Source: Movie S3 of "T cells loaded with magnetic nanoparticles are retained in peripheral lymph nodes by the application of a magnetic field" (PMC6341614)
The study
The authors load T cells with magnetic iron oxide nanoparticles (MNPs) and test in vitro and in living mice how the loading, and an external magnetic field, affect the cells' viability, function, migration and localisation.

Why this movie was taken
It is the no-magnet condition of a set of intravital two-photon recordings of the surgically exposed popliteal lymph node of C57BL/6 mice; companion movies use one or two magnets. A 1:1 mixture of primary mouse T cells was injected intravenously just before recording: MNP-free cells (blue) and MNP-loaded cells (red), each labelled with a CellTracker dye. Grey marks high endothelial venules, labelled with injected MECA79 antibody. Single panel, shown as a view of a z stack (11–15 slices, 4 µm apart). The methods give one stack every 20 s for 30 min; the printed clock runs from 0:00:00 to 0:29:40 (h:min:s), and the file has 61 frames, so the interval between frames may differ. Scale bar 20 µm.

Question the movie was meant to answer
Without a magnet, where are MNP-loaded and MNP-free T cells in the lymph node soon after transfer, and how do they move?

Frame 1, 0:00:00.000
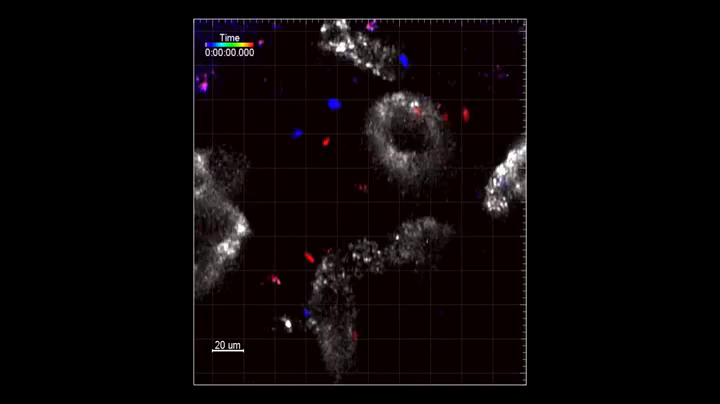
The popliteal lymph node recruits T cells from blood through high endothelial venules (HEVs), whose tall endothelial cells carry peripheral node addressin, the sulfated glycans that MECA79 binds. In other work, T cells roll on these glycans through L-selectin, respond to CCL21 through CCR7, arrest through LFA-1, cross the wall, then crawl along the stromal network. This recording asks whether T cells carrying MNPs still do this without a magnet, compared with MNP-free cells in the same node.

The node has already received both populations. One HEV is cut across, its MECA79-labelled wall surrounding an unlabelled lumen, and others run lengthwise. MNP-loaded cells appear at the inner side of that wall, at its outer edge and just beyond, positions that would fit successive stages of exit, although in this stack view a cell may lie above or below the wall. MNP-free cells sit beside two HEVs, and cells of both kinds lie in the parenchyma between vessels, so some have probably already left the blood. Several are elongated, consistent with crawling, but one frame cannot show movement. Speckled clusters carrying both dye signals near the node region's margin are probably autofluorescent cells or debris rather than intact transferred T cells.

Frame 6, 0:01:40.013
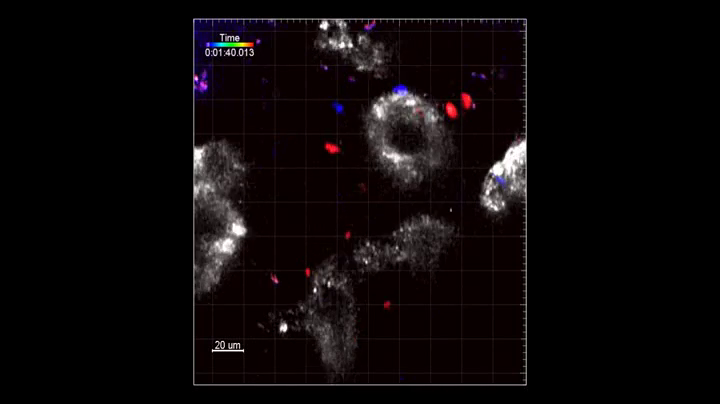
T cells of both kinds are crawling, which confirms the movement that elongated shapes only suggested before. An MNP-free cell leaves the end of one HEV, crosses the parenchyma and flattens against the outer wall of the cross-cut HEV, covering roughly 20 µm in 100 s (about 11 µm/min). Such speeds are typical of actin-driven T-cell crawling in lymph nodes. Another MNP-free cell moves similarly before disappearing, probably by leaving the imaged depth, whereas a third shifts only about 4 µm, so pausing occurs in this population too.

MNP-loaded cells move within the same range: one crawls about 10 µm along the lower HEV, and another shifts about 5 µm in the parenchyma. With so few cells, this does not show a loading effect. Beside the cross-cut HEV, a loaded cell brightens at 40 s and later stands clear of the wall. It may have just exited, but a change of depth would look similar. The loaded cell at the wall's inner side stays put, perhaps arrested or still crossing.

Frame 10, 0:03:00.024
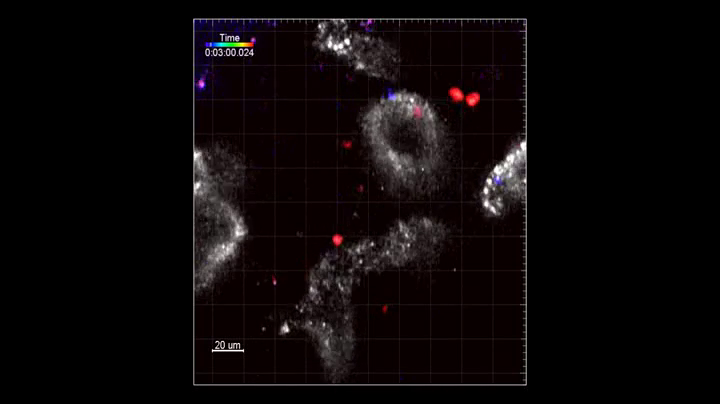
MNP-loaded T cells keep crawling after transfer. Beside the cross-cut HEV, two loaded cells converge, touch for about 40 s, then separate. They probably crawled past each other, although their identities are uncertain while touching. So brief a contact fits chance crowding better than stable adhesion or magnetic clumping. Another loaded cell covers about 10 µm in 80 s (7 µm/min) toward this vessel while dimming, probably changing depth.

The MNP-free cell on the vessel's outer wall slows, shifting only about 6 µm along it before its signal shrinks. The loaded cell at the inner side stays put while becoming clearer. In other work, T cells in popliteal nodes cross the endothelium in about 1.5 min but then stay about 20 min in the channel between it and the reticular-cell sheath (PMC9715433), so this cell may be arrested, crossing or held beneath the endothelium; no exit is visible. An MNP-free cell likewise lingers over the MECA79-labelled wall of a neighbouring HEV.

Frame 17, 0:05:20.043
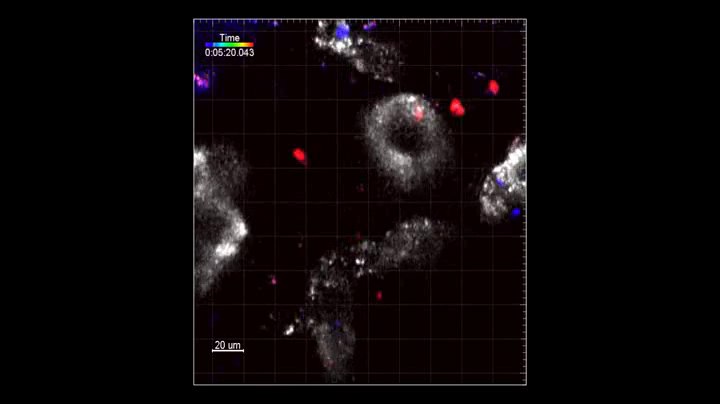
T cells of both kinds keep crawling, but in bursts and pauses, the stop-and-go motility typical of lymph-node T cells. After the contact, one loaded cell moves about 9 µm further from the cross-cut HEV in 40 s (roughly 14 µm/min), then slows; its former partner shifts only about 8 µm in 140 s. Their separation further weakens the idea of magnetic clumping. Another loaded cell advances along the lower HEV at a similar early pace, stalls, then nearly disappears, probably by changing depth. Loaded cells can therefore match the MNP-free cell's first speed.

At the inner side of the cross-cut HEV, the loaded cell stays anchored but lengthens, which would fit slow squeezing into the endothelium, though no exit is visible. An MNP-free cell also still lingers over the neighbouring HEV. Another appears suddenly over the upper HEV in the last 20 s; it may have arrested from blood or crawled in from another depth, as probably did a loaded cell that brightens almost in place in the parenchyma.

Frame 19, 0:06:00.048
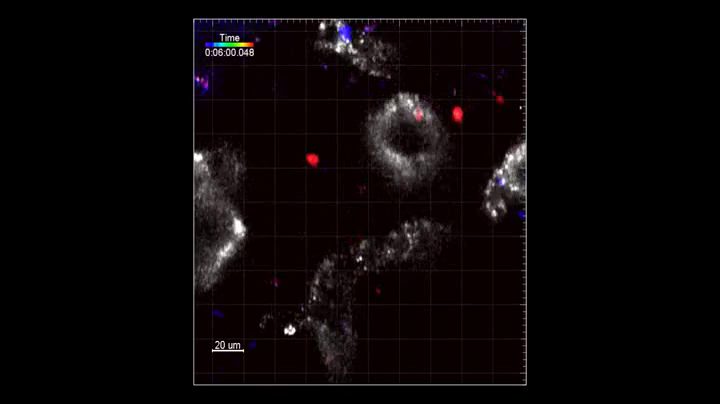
MNP-loaded T cells keep crawling without a magnet. The parenchymal loaded cell that brightened almost in place now advances about 9 µm in 40 s (roughly 13 µm/min), rounding up from an elongated shape. A second loaded cell covers a similar distance toward the neighbouring HEV while fading. It is probably changing depth, although the vessel outlines also alter slightly, so small tissue shifts may contribute. Its former contact partner moves only about 4 µm and condenses from a two-lobed to an oval shape, perhaps withdrawing a protrusion as it pauses.

At the HEVs, cells stay put. The MNP-free cell that appeared over the upper vessel has shifted only about 2 µm, too little for ongoing rolling, so it is either firmly attached or crawling slowly. Another MNP-free cell still lingers over the neighbouring HEV. The loaded cell in the cross-cut wall neither advances nor lengthens further, which weakens the suggestion of active squeezing; prolonged arrest or retention in the wall also fits.

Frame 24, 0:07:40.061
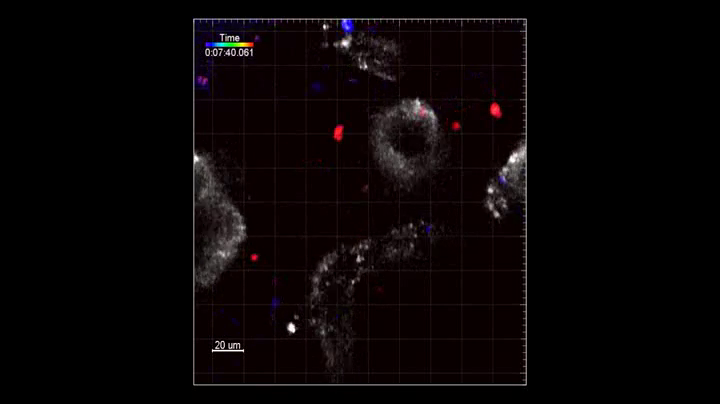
Fast crawling now occurs in both populations, so MNP loading leaves at least some cells fully motile without a magnet. The rounded parenchymal loaded cell re-elongates and travels about 24 µm toward the cross-cut HEV (roughly 14 µm/min), with short steps first and its longest, near 9 µm, in the last 20 s. This fits renewed actin-driven polarity after a pause. An MNP-free cell covers about 30 µm beside the lower HEV (near 18 µm/min) before dimming. Two individuals cannot establish a difference.

A loaded cell appears at the outer edge of the large HEV, a different vessel from the neighbouring HEV where the MNP-free cell lingers, and moves about 7 µm away in 60 s. It is a good exit candidate, although its crossing was not seen and it may have risen from another depth. An MNP-free cell appears in the lower HEV and holds position for 80 s, consistent with firm arrest. The loaded cell in the cross-cut wall shifts no more than the vessel outline, so prolonged retention still fits best.

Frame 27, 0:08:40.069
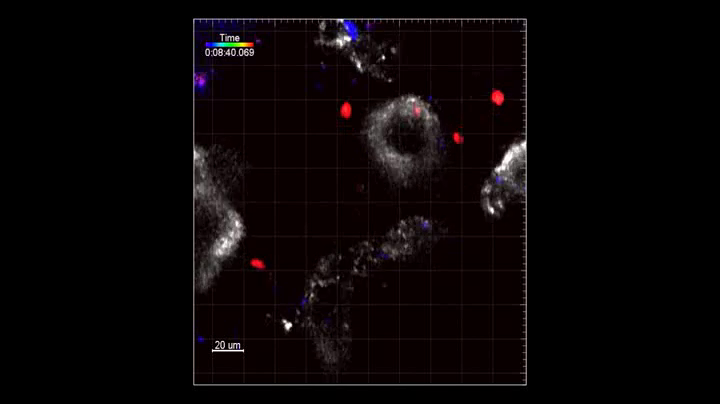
MNP-loaded T cells continue steady amoeboid crawling without a magnet. The loaded cell that had headed for the cross-cut HEV now passes alongside it, covering about 15 µm in three similar steps of about 5 µm per 20 s. It changes course without pausing, as expected if local cues or the stromal network guide it. On the vessel's other side, a second loaded cell first brightens, then moves about 7 µm roughly parallel to the wall. The exit candidate beside the large HEV stretches from round to elongated and moves a further 5 µm away, consistent with polarising in the parenchyma, though its origin remains unproven.

MNP-free cells mostly hold at HEVs. The one in the lower vessel moves only with its wall, now for over two minutes, strengthening firm arrest. Another shines farther along this vessel at 8:00, almost disappears at 8:20 and is faintly back by 8:40 only about 3 µm away, so it probably stayed attached and changed depth rather than tethering for a moment. The loaded cell in the cross-cut wall also remains, so prolonged residence occurs in both populations.

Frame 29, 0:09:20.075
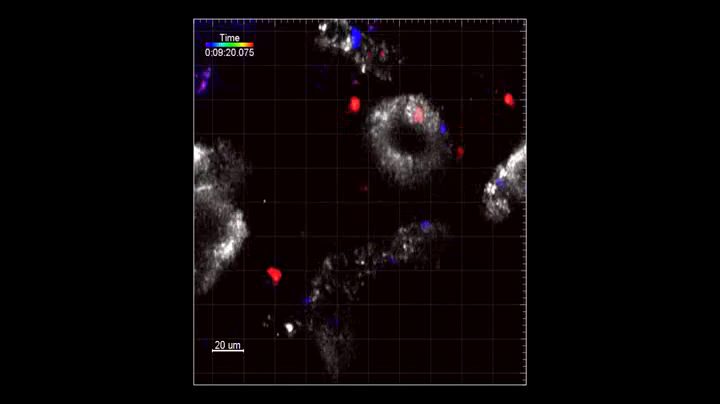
MNP-loaded T cells are still crawling without a magnet, and one of them speeds up. The exit candidate beside the large HEV moves about 13 µm toward the lower HEV in 40 s (near 19 µm/min, with perhaps 2 µm due to tissue shift). Its second step is almost twice its first, and it changes from elongated to broad and angular, probably as it extends or reshapes its leading edge. Beside the cross-cut HEV, one loaded cell travels about 9 µm along the outside and dims, probably changing depth, while another approaches the opposite wall.

The loaded cell in that wall looks larger and clearer, but the MECA79 pattern around it also changes and the cell barely moves relative to the wall. A depth shift therefore fits better than escape. An MNP-free cell that had been a faint signal at the outer edge since 8:20 brightens and moves about 6 µm along it in the last 20 s, so it probably rose into the imaged depth rather than exiting just now. On the upper HEV, an MNP-free cell moves about 3 µm, hardly more than the vessel does, which fits firm attachment rather than rolling, although the field edge cuts it. One in the lower HEV remains in place while the dimmer cell farther along creeps about 5 µm.

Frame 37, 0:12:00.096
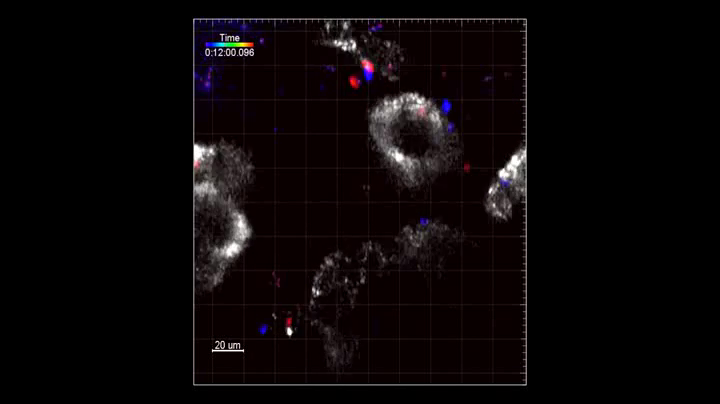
T cells of both kinds now gather at the edge of the upper HEV, in the best exit sequence so far. The MNP-free cell seen there since about 5:20 creeps about 9 µm along the vessel in 100 s, then moves about 15 µm in the last 60 s, fastest at the end, and stands just beyond the MECA79-labelled wall. A loaded cell that brightened over this vessel at 9:40 closes in on it and now sits at the wall's edge behind it. Both may be using one exit site, since in other work several T cells leave an HEV in turn at the same hot spot (PMC9715433), though crawling above or below the wall remains possible. A second loaded cell approaches from the parenchyma at about 5 µm/min.

Along the outside of the cross-cut HEV, an MNP-free cell crawls about 12 µm in 60 s, then pauses. This would fit crawling in the channel under the vessel's reticular-cell sheath, known from other work. The loaded cell in that wall still has not left after 12 minutes. The fast loaded cell slows to about 8 µm/min until 11:00, then dims while speeding up to about 19 µm/min. It is probably changing depth as it crawls on beside the lower HEV.

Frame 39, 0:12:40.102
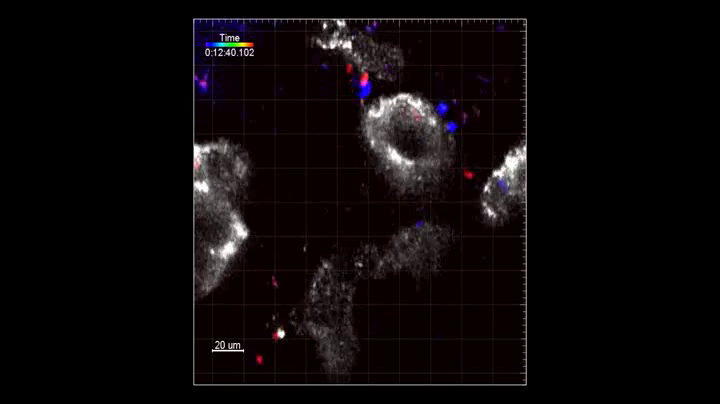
The pair at the upper HEV moves on into the parenchyma, which strengthens the case for exit at one site, although crossing from lumen to tissue was never resolved. The MNP-free cell leads by moving about 10 µm in 40 s. The loaded cell covers about 8 µm, mostly in the second half, and stays roughly 6 µm behind it. Tandem crawling along a shared stromal path is one explanation. The second loaded cell passes them the other way, moving about 9 µm toward the vessel as it dims, so neither tissue shift nor a shared pull explains these paths.

Beside the cross-cut HEV, two MNP-free cells stay at the outer wall. The lower one brightens almost in place, perhaps rising into the imaged depth. The loaded cell within that wall fades but stays on its inner side; the MECA79 pattern changes too, suggesting a depth shift rather than escape. Near the lower HEV, an MNP-free cell moves about 10 µm in 20 s, then vanishes, while the loaded cell that had dimmed there crawls on, about 12 µm in 40 s.

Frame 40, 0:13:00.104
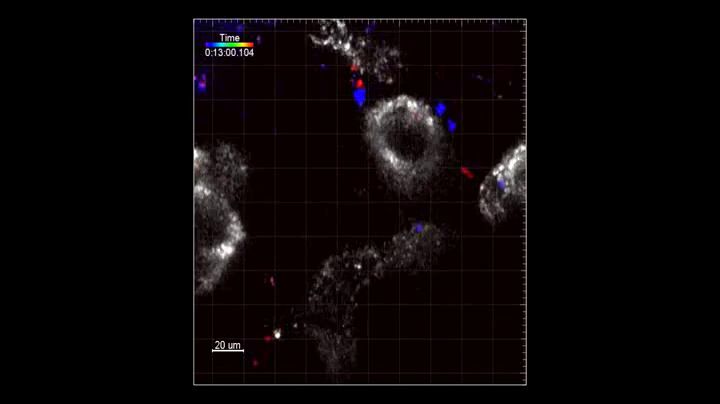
T cells of both kinds keep crawling away from the upper HEV in close tandem. The leading MNP-free cell advances about 5 µm in 20 s, of which perhaps 2 µm is tissue shift, since the vessels and a fixed bright spot drift too. It now tapers in its direction of travel, probably a polarised leading edge, and the MNP-loaded cell keeps close behind. This continued order fits a shared stromal path, though following by chance remains possible. The second loaded cell moves toward the vessel and dims, so it still opposes the pair.

Between the cross-cut HEV and its neighbour, a loaded cell stretches from compact to rod-like with almost no net displacement, consistent with repolarising before it moves, although a tilt in depth could look similar.

The two MNP-free cells outside the cross-cut HEV, the one on the neighbouring HEV and the faint loaded cell within the cross-cut wall barely move relative to the vessels. Pausing thus continues in both populations.

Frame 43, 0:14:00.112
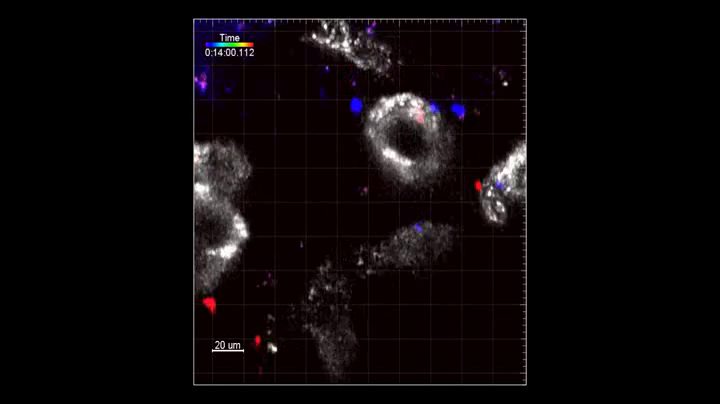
MNP-loaded T cells still repolarise and crawl without a magnet. The rod-shaped loaded cell turns compact and brighter, then moves about 10 µm in 60 s to the outer wall of the neighbouring HEV. Its displacement supports repolarisation over a simple tilt; its approach from the parenchyma shows that a cell at an outer wall need not have just exited there.

A loaded cell appears beside the large HEV's lower end at 13:40 and moves about 6 µm in 20 s. It may have exited, crawled in from outside the field or changed depth.

The tandem breaks up: the MNP-free leader slows to about 6 µm in 60 s and rounds up, while its loaded follower fades, probably leaving the imaged depth. Beside the cross-cut HEV, one MNP-free cell resumes crawling, about 10 µm past its partner, which dims at the wall. The loaded cell in that wall brightens again in place, supporting the depth-shift explanation and retention to 14 minutes.

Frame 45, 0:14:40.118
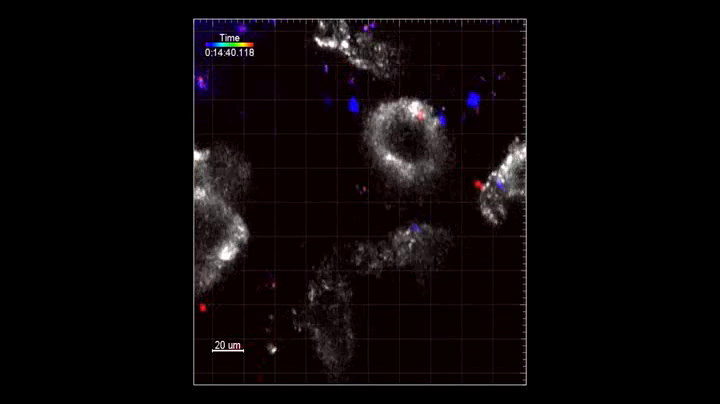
T cells of both kinds alternate between crawling and pausing, and two neighbouring MNP-free cells now take separate routes. The one that had resumed crawling heads away from the cross-cut HEV, covering about 11 µm in two similar steps (near 17 µm/min) and lengthening briefly before turning compact. Its partner brightens again and slides up to 9 µm along the outer wall, mostly in the last 20 s. The wall itself shifts by 2-3 µm, so its true crawl is shorter. Its earlier dimming was therefore probably a change of depth, and the wall may be guiding its path.

The loaded cell at the neighbouring HEV stays in place and stretches toward the wall, perhaps probing it. Beside the large HEV, another loaded cell turns sharply, with two 4-5 µm steps leaving only about 5 µm of net movement. A third crawls about 13 µm in 40 s away from the lower HEV while fading to a faint trace, so it is probably leaving the imaged depth as it moves.

The former tandem leader is nearly stationary. The loaded cell in the cross-cut wall and the MNP-free cells on the other HEVs also remain, so pausing still occurs in both populations.

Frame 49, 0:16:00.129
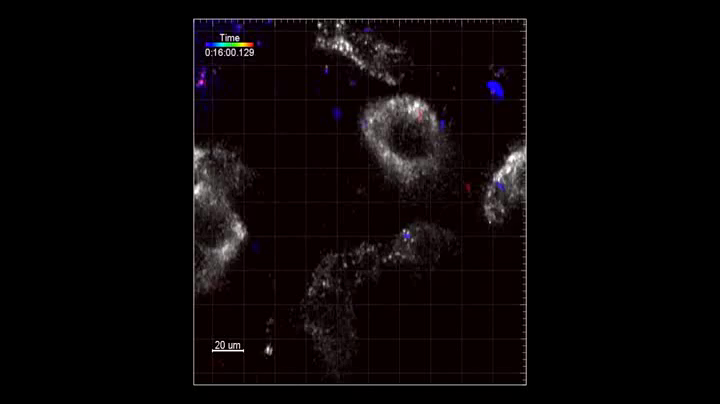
T cells of both kinds crawl, with the longest followed paths now among MNP-free cells, and two arrested MNP-free cells start again. The former tandem leader resumes crawling and covers about 13 µm in 80 s, reaching the outer wall of the cross-cut HEV, where it fades, probably changing depth. A fainter MNP-free cell moves the same way behind it, which fits a shared stromal path. The MNP-free cell leaving that vessel's other side goes about 15 µm further, slows, then elongates obliquely, perhaps repolarising to turn. In the lower HEV, the long-arrested MNP-free cell shifts about 7 µm, roughly 5 µm beyond tissue drift, so it is probably creeping along the vessel.

At the neighbouring HEV, the loaded cell stretches toward the wall, then backs off about 7 µm and dims: contact without entry. Near the large HEV, another loaded cell moves about 11 µm toward the vessel before vanishing. A third, faint at 14:40, brightens again after crawling about 10 µm in 40 s, which supports a depth change. Beside the large HEV, a very faint MNP-free signal ends about 9 µm beyond the outer edge, a weak exit candidate. The loaded cell in the cross-cut wall thins but remains.

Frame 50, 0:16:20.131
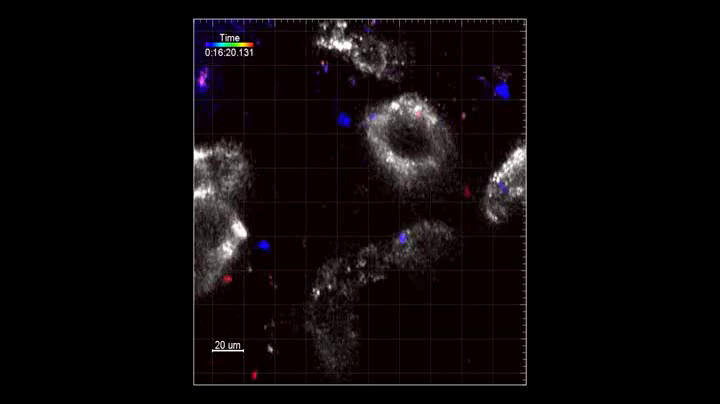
The weak exit candidate beside the large HEV proves to be a real MNP-free T cell: its signal becomes strong and compact about 5-6 µm farther from the wall after 20 s (roughly 17 µm/min). This outward course fits recent exit, but its crossing remains unseen. Several cells brighten together while the MECA79 pattern sharpens in the large HEV and opens into a ring in the upper one, so the node has probably shifted in depth. Two loaded cells, one at the large HEV's lower outer edge and one deeper in the parenchyma, may simply have come into view.

The second MNP-free cell keeps heading for the cross-cut HEV, about 6 µm nearer, still consistent with a shared path behind the former leader, which is probably the faint signal now over that wall. The obliquely stretched MNP-free cell becomes compact and moves about 5 µm. The loaded cell in the cross-cut wall stays there, past 16 minutes, while the MNP-free cell at its outer edge is lost, perhaps through the same depth change.

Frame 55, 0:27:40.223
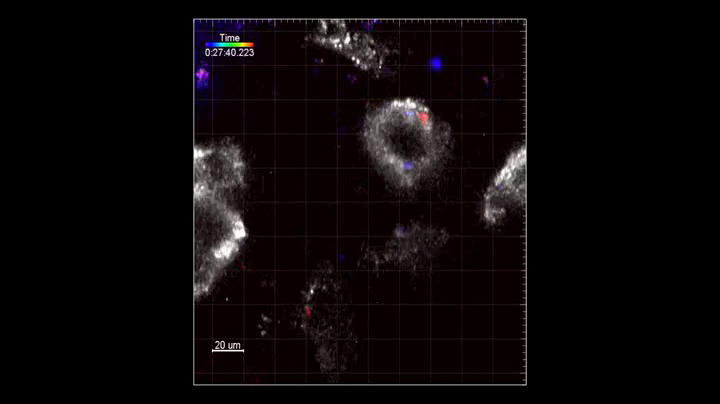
T cells of both kinds are at HEVs again near 28 minutes, so residence at the vessels continues without a magnet. A loaded cell occupies the same part of the cross-cut HEV wall. It is brighter and probably the retained cell, which was still there at 17:20. The image at 17:40 only repeats the one at 17:20 and the clock then jumps to 27:40, so more than ten minutes are unseen and a replacement cannot be excluded. Two MNP-free signals now lie within this ring, one beside the loaded cell and one in the opposite wall, which would fit continued entry from blood. The lower HEV has a loaded cell at its edge, arrival unseen.

Before the gap, the MNP-free cell that had probably left the large HEV travels about 8 µm in 20 s, then slows to 2-3 µm per step and rounds up, an ordinary pause. The MNP-free cell approaching the cross-cut HEV fades before reaching it, which weakens the shared-path idea.

The parenchyma now shows few cells. They probably dispersed out of view, though bleaching or a depth shift could contribute.

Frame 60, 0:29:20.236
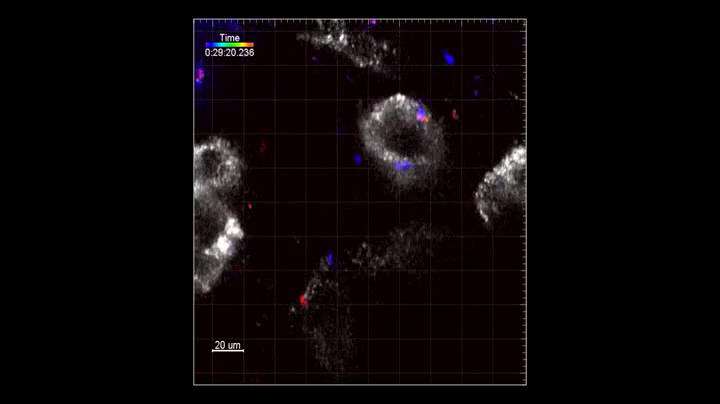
T cells of both kinds still occupy the HEVs and crawl as the recording nears its end without a magnet. In the cross-cut HEV, an MNP-free cell creeps about 5 µm along the inner wall toward the retained loaded cell, mostly in the first 20 s, then brightens and overlaps it. Both may be using the same pocket or exit site, though one may lie above the other. Neither leaves. In the opposite wall, the MNP-free signal spreads along the endothelium and becomes two-lobed, either one flattening cell or two neighbours. Another appears just outside this wall in the last 20 s; exit or a depth change could explain it.

In the parenchyma, an MNP-free cell elongates and crawls about 10 µm, faster at first, against the vessels' 3-4 µm drift. At the lower HEV, a loaded cell brightens and shifts about 4 µm relative to the wall. Several signals return or strengthen, so depth change explains the earlier scarcity better than bleaching.

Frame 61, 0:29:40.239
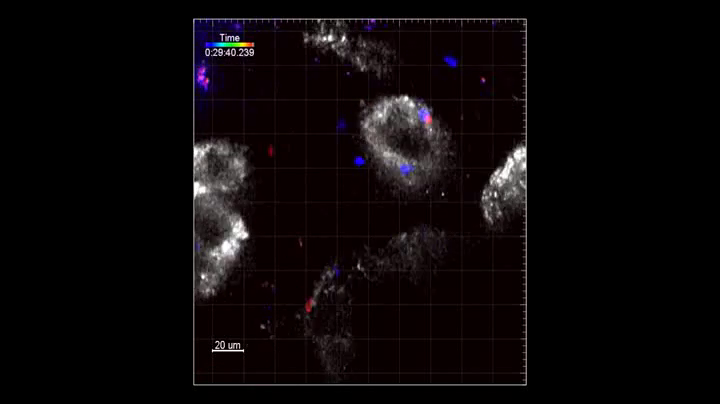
T cells of both kinds end the recording mostly paused at the HEVs. The vessels drift by about 2-4 µm in these last 20 s, and most cells simply move with them. In the cross-cut HEV, the MNP-free cell and the retained loaded cell now appear side by side in the inner wall, which fits two neighbours sharing a pocket, and neither leaves. In the opposite wall, the two-lobed MNP-free signal gathers into one compact body, favouring a single cell that flattened and then retracted. The MNP-free cell just outside brightens and rounds without moving away, so exit remains unproven.

The crawling MNP-free parenchymal cell now barely outpaces drift, an ordinary pause. At the lower HEV, the loaded cell stays at the wall, while an MNP-free cell shifts about 5 µm beyond drift and dims, probably changing depth.

Without a magnet, loaded and MNP-free T cells thus share the same places and stop-and-go behaviour. Too few cells were followed to exclude a modest loading effect, and no complete wall crossing was resolved.

